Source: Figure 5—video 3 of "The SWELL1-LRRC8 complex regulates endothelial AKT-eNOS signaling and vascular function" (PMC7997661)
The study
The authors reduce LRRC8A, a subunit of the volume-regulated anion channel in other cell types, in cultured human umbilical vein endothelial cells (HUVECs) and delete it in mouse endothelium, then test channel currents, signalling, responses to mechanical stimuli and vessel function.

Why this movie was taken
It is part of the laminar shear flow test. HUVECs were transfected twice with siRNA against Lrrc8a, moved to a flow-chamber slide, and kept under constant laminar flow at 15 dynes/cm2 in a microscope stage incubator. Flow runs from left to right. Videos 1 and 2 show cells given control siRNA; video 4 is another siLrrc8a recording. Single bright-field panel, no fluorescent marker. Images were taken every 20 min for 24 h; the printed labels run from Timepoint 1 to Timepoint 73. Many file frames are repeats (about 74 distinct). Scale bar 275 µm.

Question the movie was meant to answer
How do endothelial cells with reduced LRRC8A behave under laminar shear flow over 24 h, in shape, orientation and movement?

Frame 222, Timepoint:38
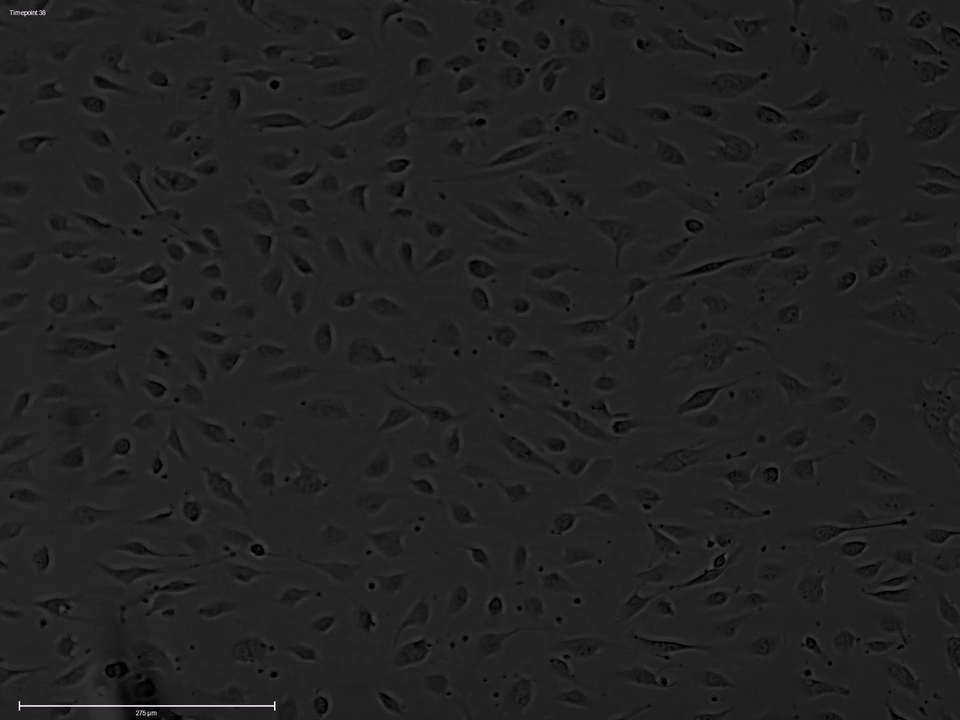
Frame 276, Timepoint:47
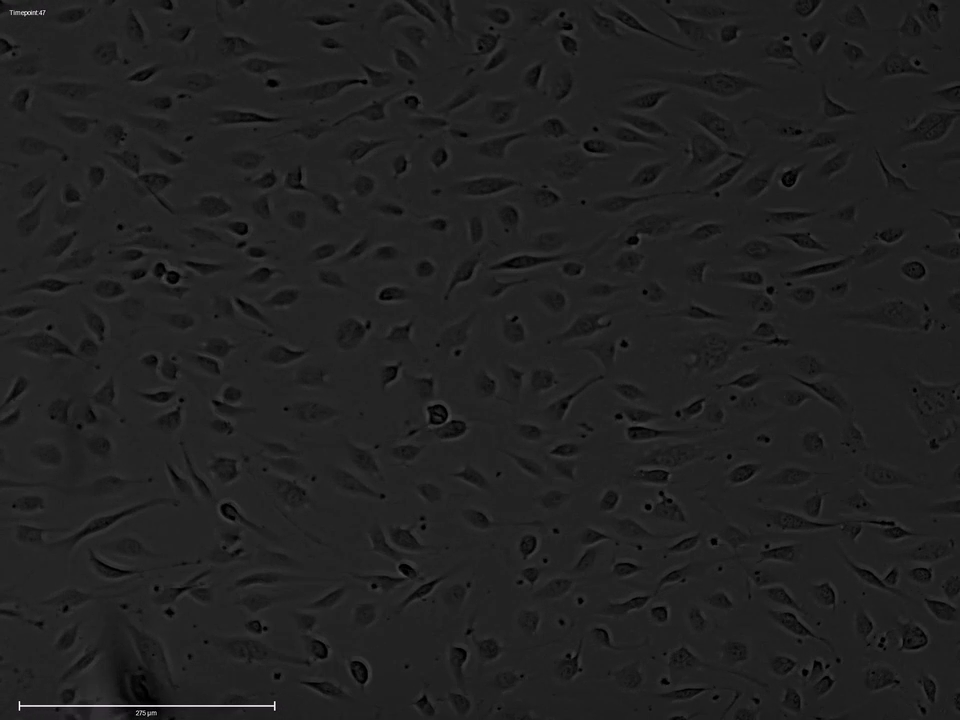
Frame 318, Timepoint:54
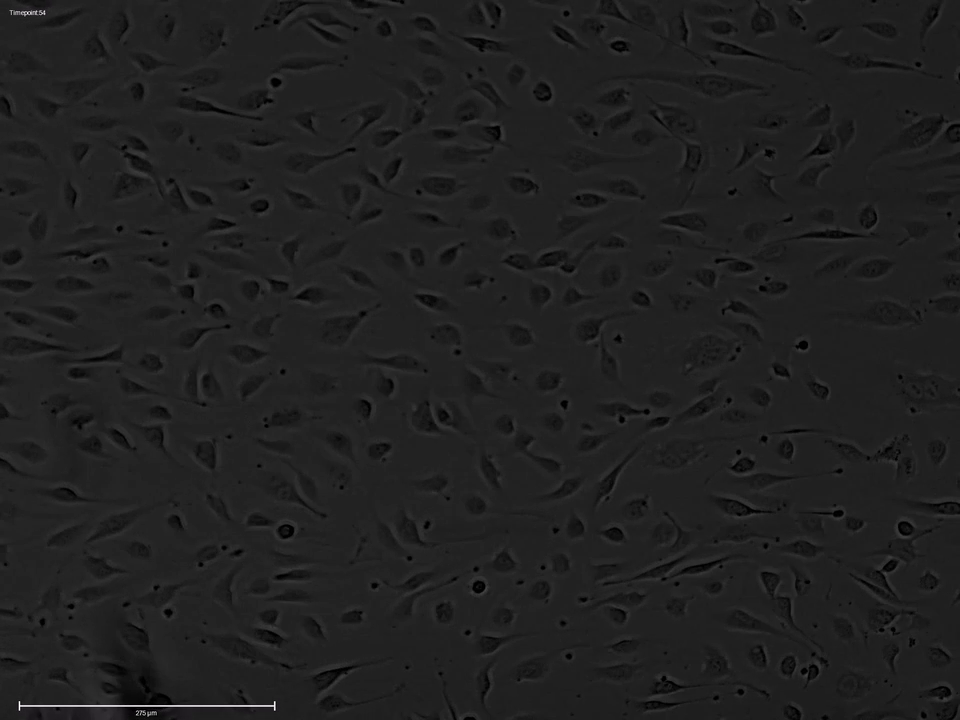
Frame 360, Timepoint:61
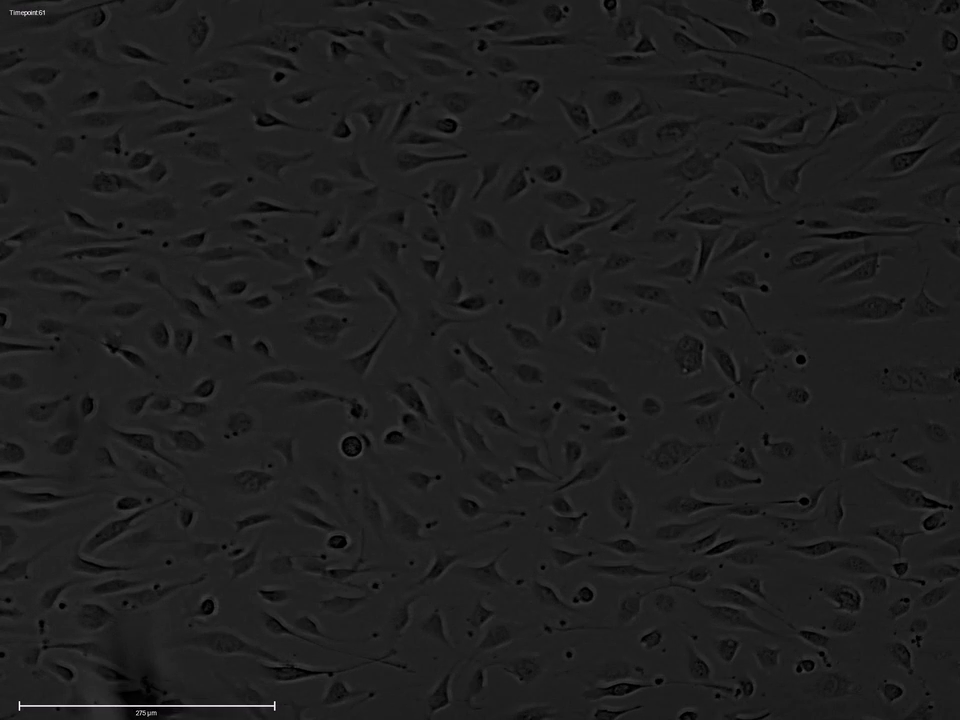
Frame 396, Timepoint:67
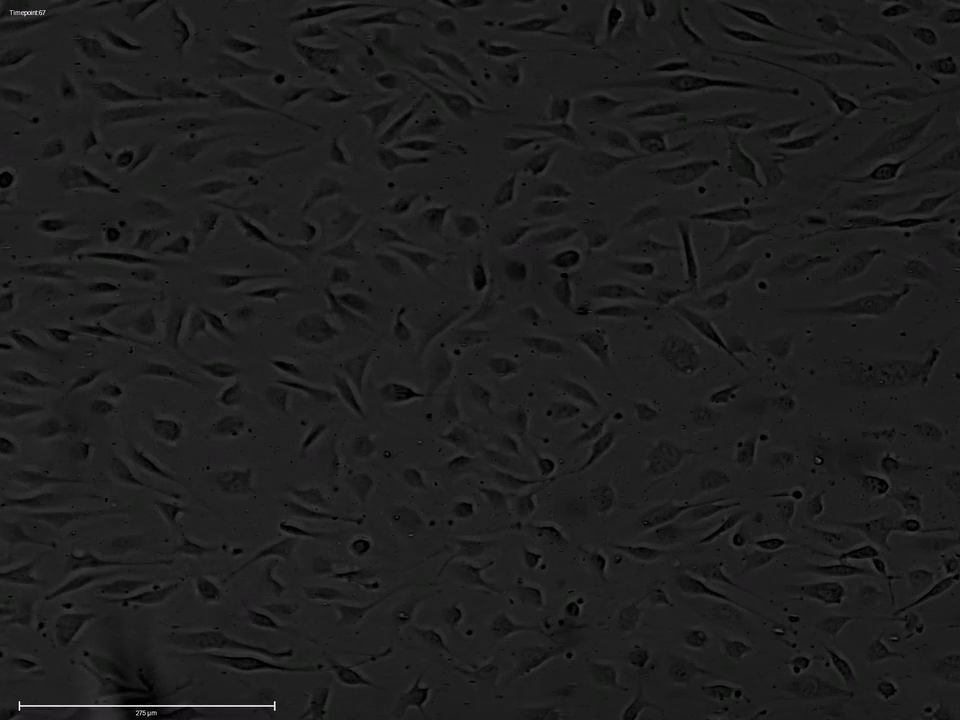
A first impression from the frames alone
Knockdown layer is a mosaic: control-like upstream patch beside a poorly responding centre. Late spindles upstream are long and stacked along flow, while central cells stay oval, triangular or oblique. The last note puts length-to-width near 2.8 upstream and near 2 in the centre. The summary gives whole control fields 2.7-2.8, so part of this field may respond like controls and the lower field average may come mainly from the unresponsive part. Inferred causes are uneven siRNA depth, local density, or blocking by neighbours. A uniform weakening of flow sensing would not predict this pattern.

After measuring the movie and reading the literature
Part of a knockdown cell layer stops aligning
In one of two recordings of LRRC8A-depleted vessel-lining cells under flow, a middle band of cells began lining up like its neighbours but then stopped elongating after roughly 10 to 14 hours, while cells on both sides reached control-like shapes.

Endothelial cells normally stretch out and line up under steady flow, and the source paper reports that LRRC8A knockdown weakens this on average. In this movie the weakening is not uniform. At 24 h the left third has length-to-width 3.12 (n=89) and the right third 3.00 (n=88), near whole control fields (3.07, 2.93), while the middle third is 2.26 (n=113). Orientation shows the same band. It survives threshold changes and a segmentation-free measure, and focus and grey level of left and centre match. It is present in 1 of 2 knockdown movies and 0 of 2 controls.

Two corrections matter. The contrast is not upstream against the rest: a poor band lies between two better sides. And the band was not unresponsive throughout: until roughly 10 to 14 h it elongated and turned about as fast as the left, then stopped elongating, and its regional orientation fell from 0.48 to 0.24 and ended at 0.36-0.40. One early single-frame measure was already lower, so onset is uncertain. In tracked cells the stall in elongation is clear against the right side but weak against the left (about 1.5 SE), and their loss of orientation is not significant.

Outside the middle third, elongation (3.06) matches controls, so here the middle carries most of the elongation deficit. Orientation outside it stays below control (0.62 against 0.74-0.75), so a milder general deficit remains. The second knockdown movie lacks the band yet also has low orientation (0.62), so the band does not explain the phenotype in general.

The cause is untested. Patchy siRNA depth looks unlikely because cells were moved to the slide after transfection, which should mix them. Density alone does not account for it: the deficit survives correction, and control centres are as dense or denser and align well. Late crowding from uneven upstream drift may contribute. A shear shadow should run along the flow, whereas this band runs across it. Chance remains possible, since one control also varies between tiles.

The closest result I opened describes a temporary, clustered misalignment stage in normal endothelial layers under flow (PMC12518141). I read the band as a possible case of that; whether knockdown enlarges it cannot be shown from one field. The paper does not discuss it, though by eye Figure 5B overlaps this band. Large stitched fields at matched density, with LRRC8A staining after flow, would decide.

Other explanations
1. Patch-wise siRNA depth, the first reader's lead idea (about 10%). Untested: needs LRRC8A stain. For: knockdown per cell unknown; patch in 0 of 2 controls. Against: cells were transfected in six-well plates, then moved to the slide, which should mix them (inference); the centre first kept pace with its flanks.
2. Local density, cell size or late crowding (about 15%). For: centre 55.6 vs left 43.3 and right 38.2 cells per 1e5 px; density vs lnAR rho -0.14, p 0.016; centre-box count rises from 51 to 64 late; drift in the last 8 h is -35±7 px at x 480-640 but -12±7 px at x 320-480, about 2.4 SE. Against: the middle-third deficit survives density and size covariates (lnAR -0.310 to -0.303, t -5.0; S -0.211 to -0.205, t -2.5); control centres are as dense or denser (57.3, 70.3) and align well. The drift pattern is not steady: at TP37-61 the strongest step is at x 640-800, and counts at x 480-640 do not rise.
3. Local shear defect or debris wake (about 10%). Untested: needs beads. For: a dark object lies at lower left. Against: the band runs across the flow, both sides align, and the centre kept pace early.
4. Chance field heterogeneity (about 20%). For: 1 of 2 knockdown movies, and control video 2 also differs between tiles (AR F 2.17, p 0.011). Against: tile ICC for lnAR 0.117 here vs -0.006, 0.031, -0.024, and the sign is opposite in controls.
5. Segmentation or focus artefact: rejected.

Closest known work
Nearest, opened: PMC12518141 (Nat Phys 2025; passages). Human aortic endothelial layers at about 20 dyn/cm2 order in three stages with temporary misalignment; new defects are highly localised, with defect-rich regions beside defect-free ones. Same: multicellular, local, mid-course misalignment under steady flow. Differs: unperturbed aortic cells, 40 mm2 fields, up to 64 h. What is left as new: one such local failure in an LRRC8A-knockdown HUVEC field, with control-like elongation on both sides.
PMC7997661 (source; opened): mean impairment after knockdown; no regional analysis found.
PMC5272905 (P2Y2) and PMC12052130 (Tie-2), search abstracts only, not opened: HUVEC flow response after receptor block or siRNA; no regional patches in the abstract text shown.
PMC9165505, abstract only, not opened: collective alignment along or across flow by flow intensity; no knockdown mentioned.

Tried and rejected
First segmentation missed pale cells and was replaced. Checks ended without output and were rerun in other batches. Early shape as a predictor of late shape: correlation 0.18, 0.01, 0.13 over the first three windows (n 109-138), so no fixed responder class was detected by shape. Whether the patch travels with its cells could not be settled: net drift of about 20-70 px is small against its width. Control tracking was done only in video 2. A regional density comparison for the control left thirds is rough because the main movie's mask area was reused. The call budget is spent, so a defect map, a test of the late S recovery and image registration of Fig. 5B could not be run.

